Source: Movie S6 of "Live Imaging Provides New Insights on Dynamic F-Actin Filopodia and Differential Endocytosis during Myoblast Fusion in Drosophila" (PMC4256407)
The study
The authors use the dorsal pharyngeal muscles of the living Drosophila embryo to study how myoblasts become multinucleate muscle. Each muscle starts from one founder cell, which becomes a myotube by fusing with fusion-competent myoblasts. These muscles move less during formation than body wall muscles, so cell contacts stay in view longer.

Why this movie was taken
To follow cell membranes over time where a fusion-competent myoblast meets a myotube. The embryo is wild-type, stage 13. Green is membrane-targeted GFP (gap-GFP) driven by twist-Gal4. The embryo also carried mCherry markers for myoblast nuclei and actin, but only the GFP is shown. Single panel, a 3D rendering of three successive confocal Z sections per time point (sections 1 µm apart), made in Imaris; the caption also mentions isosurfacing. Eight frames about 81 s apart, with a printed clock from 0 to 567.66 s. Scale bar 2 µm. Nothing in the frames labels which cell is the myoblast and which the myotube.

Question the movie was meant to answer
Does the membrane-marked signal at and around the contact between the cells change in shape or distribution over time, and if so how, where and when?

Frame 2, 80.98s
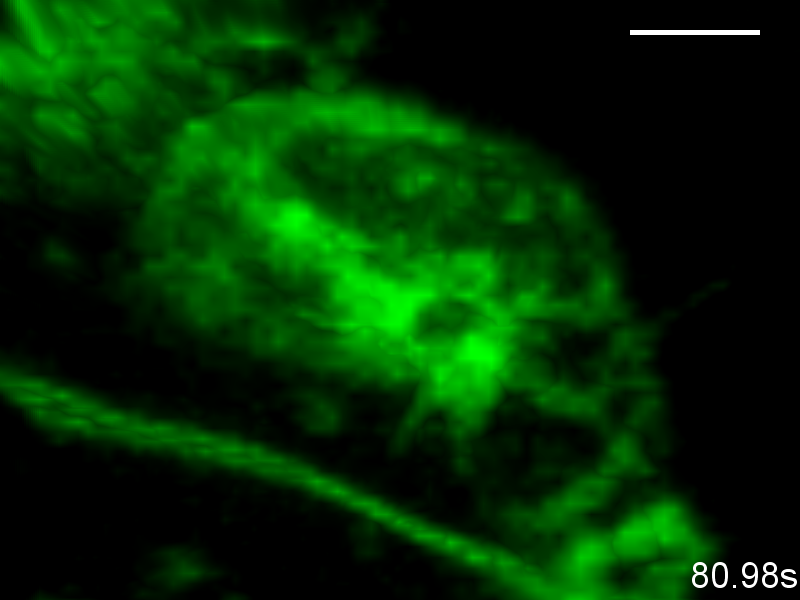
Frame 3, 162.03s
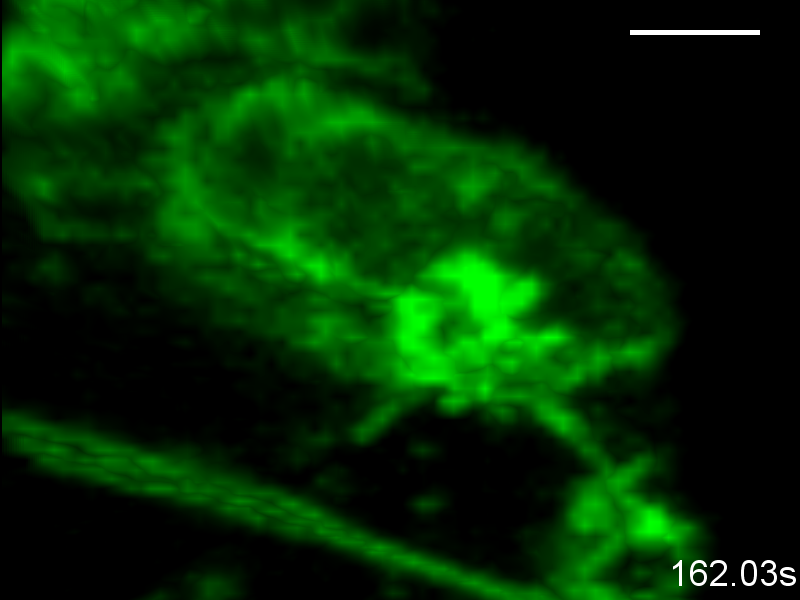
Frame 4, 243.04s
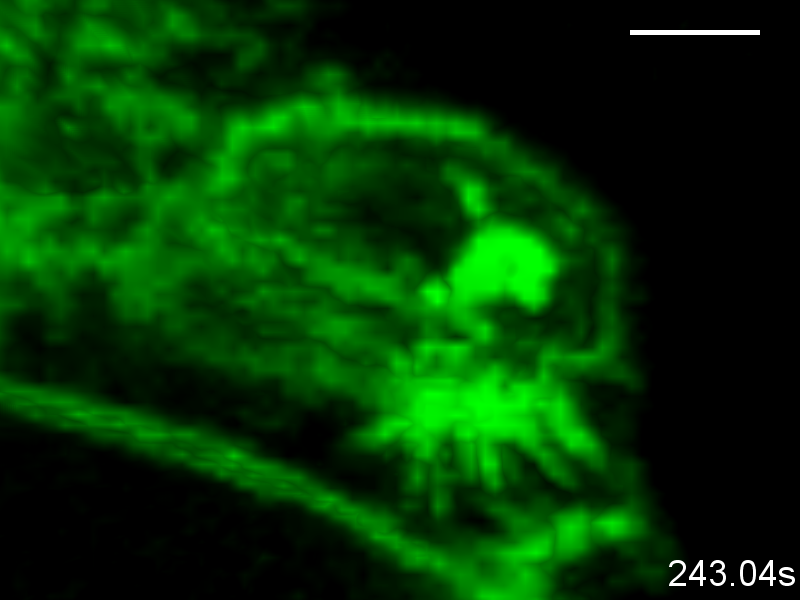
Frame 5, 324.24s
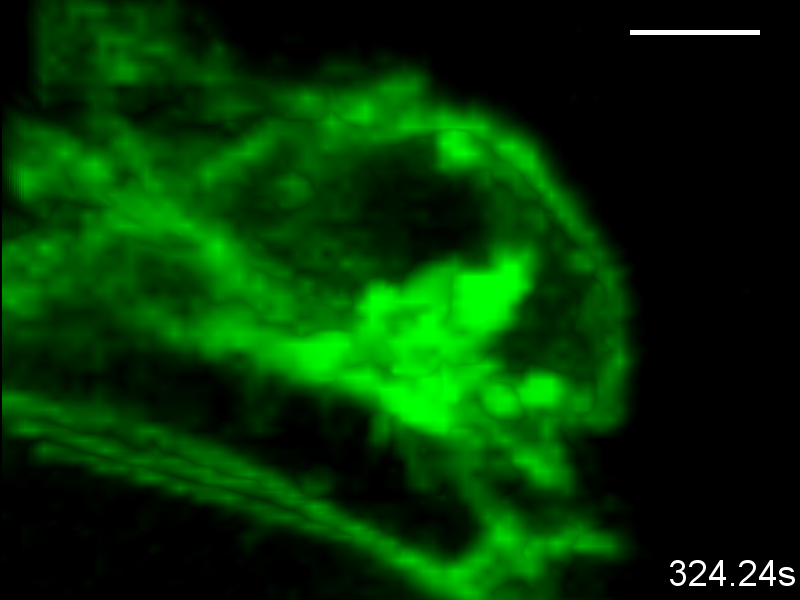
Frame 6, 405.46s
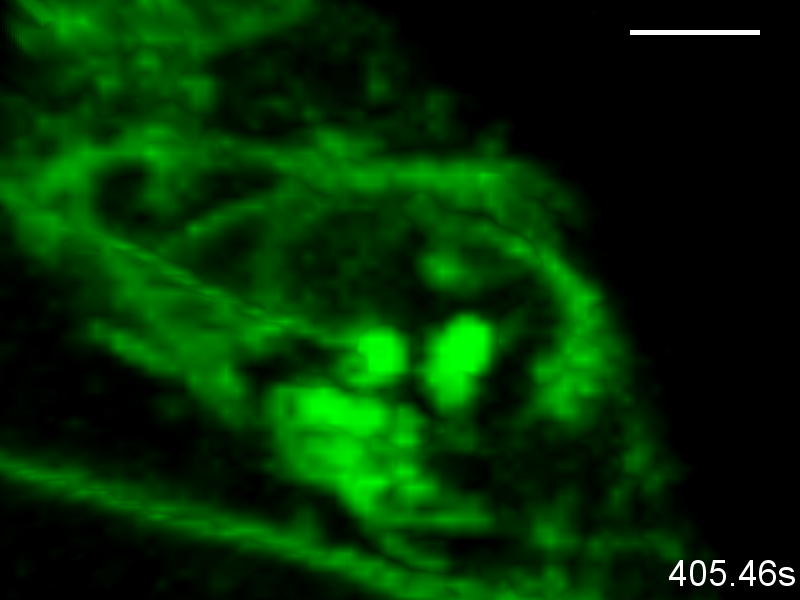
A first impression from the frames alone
A single burst of many parallel fingers precedes collapse into a dense membrane mass. Frames: one oblique process at 162 s, at least six fingers up to about 1 µm fanning toward the band at 243 s, and only faint stubs at 324 s, while membrane behind the edge reaches its greatest intense area. Knowledge: actin-filled myoblast fingers invading the partner are known from fixed electron microscopy in Drosophila, which cannot show their lifetime or synchrony. Inference: invasion may come as one coordinated volley of under about 160 s, whose withdrawal or buckling feeds the mass seen just before the edge is interrupted. Steady turnover sampled every 81 s, or a slab that briefly lay along the fingers, could look the same.

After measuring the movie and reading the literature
Fingers come and go, not one burst
In the one cell fusion filmed, a fly muscle precursor cell shows thin fingers at its contact in the first two pictures, few in the third and the fullest set in the fourth, so they are not a single burst, and the authors already reported that such fingers repeatedly extend and retract.

The movie follows one fusion-competent myoblast as it invades and joins a myotube. The first reader saw a volley of fingers at 243 s, nearly none before or after, and proposed that their withdrawal or buckling feeds the bright membrane mass at 324 s. The tests that would decide this cannot be run here: faster imaging, neighbouring depths (Fig. S2 is not available), the actin channel, and more events.

What is seen, in one event of one: the fan is real, and it appears in a single optical section of Fig. 2A, so stacking did not create it. It is not a single burst. Fingers also stand at 0 s and 81 s, in different places, and the authors arrow protrusions at all four time points. A strict count, which found none on the outer edge in the three frames where that control ran, gave 1-3, 2-3, 0-2, 2-4 and 2-3 fingers in frames 1 to 5. It misses some of the fan. A looser count gave more in every frame. The dip at 162 s and fuller set at 243 s are therefore compatible with what the reader saw, but frames 4 and 5 are not separated by either count.

The mass was growing before the fan: raw bright area climbs from 3048 to 18407 pixels over frames 1 to 5. That rise is partly confounded by a brighter field in frames 4 and 5. Scaled to the band, the area rises to frame 3, falls at the fan and triples after it, which leaves room for a late jump. So collapsed fingers are not needed to start the mass; whether they add to it is untested.

Between 162 and 243 s the whole bright base lies about 1 µm further forward while the band stays put. That fits a broad invasion tipped with fingers, as in the paper's electron micrographs, though the section depth also changed, and serial sections show fingers leaving a plane within fractions of a micrometre.

The best account is repeated, possibly intermittent, extension and retraction sampled too slowly. The paper says so: protrusions are not static at about 80 s and repeatedly extend and retract within tens of seconds. Related live fingers are reported in activated-Diaphanous fly embryos and mouse myoblasts. Movie S7 is too coarse to test it.

What is left is narrow: whether fingering peaks just before breakdown. One event cannot say. Score low.

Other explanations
1) Repeated fingering with a real late upswing before membrane breakdown. For: few at frame 3, fullest at frame 4; breakdown visible by frame 6. Against: one event, one sample; frames 4 and 5 not separated by either count. About 15%.
2) One synchronised volley whose withdrawal or buckling makes the mass (first reader). For: order fan, mass, puncta; band-scaled area jumps from 1.55 to 4.73 µm² after the fan. Against: fingers at 0 and 81 s; bright area growing before the fan. The single-volley part is contradicted; the withdrawal part is untested. About 5%.
3) Depth or rendering alone makes the changes in count and mass. For: published sections lie at 3, 3, 2, 2 µm; field brightness jumps in frames 4-5; the lower band is two or three lines in frames 1 and 3 but one in frames 2 and 4. Against: the fan is in one section of Fig. 2A. As whole cause about 5%; as a contributor likely.
4) Fingers belong to the myotube. Against: the Fig. 2 title assigns them to the fusion-competent myoblast, as do the electron micrographs of other contacts. Under 1%.

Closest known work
Nearest: PMC4256407, the source, opened: same event, same fingers, same extension and retraction. Left as new: only a possible late peak in number, not shown here.
PMC4546610 (Diaphanous, PLoS Genet 2015), passages opened: live protrusions at the fly fusion site with 'highly dynamic extension and retraction', but under activated Diaphanous, described as non-invasive, with fusion blocked; no timing to fusion.
PMC12854672 (mouse satellite-cell myoblasts, eLife), passages opened: finger-like protrusions filmed before fusion, 8 events, 2 min interval; F-actin and Arp2 signal dissolves right after fusion; other species, no synchrony in the passages read.
PMC5047678 (Kette), abstract only in search: finger-like protrusions before fusion at ultrastructural level.
PMC2995175 (Sens 2010): not in the open collection, not read. The 2014 PIP2 study that the source cites for dynamic filopodia was not found.

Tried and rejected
Finger masks by threshold and opening: mixed fingers with band and edges, unstable between thresholds. Loose contour peaks: overcount edges. Strict linked peaks with an outer-edge control: control 0 in the three frames where it ran, but undercounts the fan, so it cannot rank frames 4 and 5. Band-scaled mass: disagrees with raw area at frame 4; the band's own brightness depends on how the sections overlap, and the ridge fit is poor in frames 5-8 (ok fraction 0.52-0.70). 'Fan is a stacking artefact': rejected because Fig. 2A shows it in one section. Movie S7 as a fast test: too few pixels. Fig. S2 as a depth test: not available.

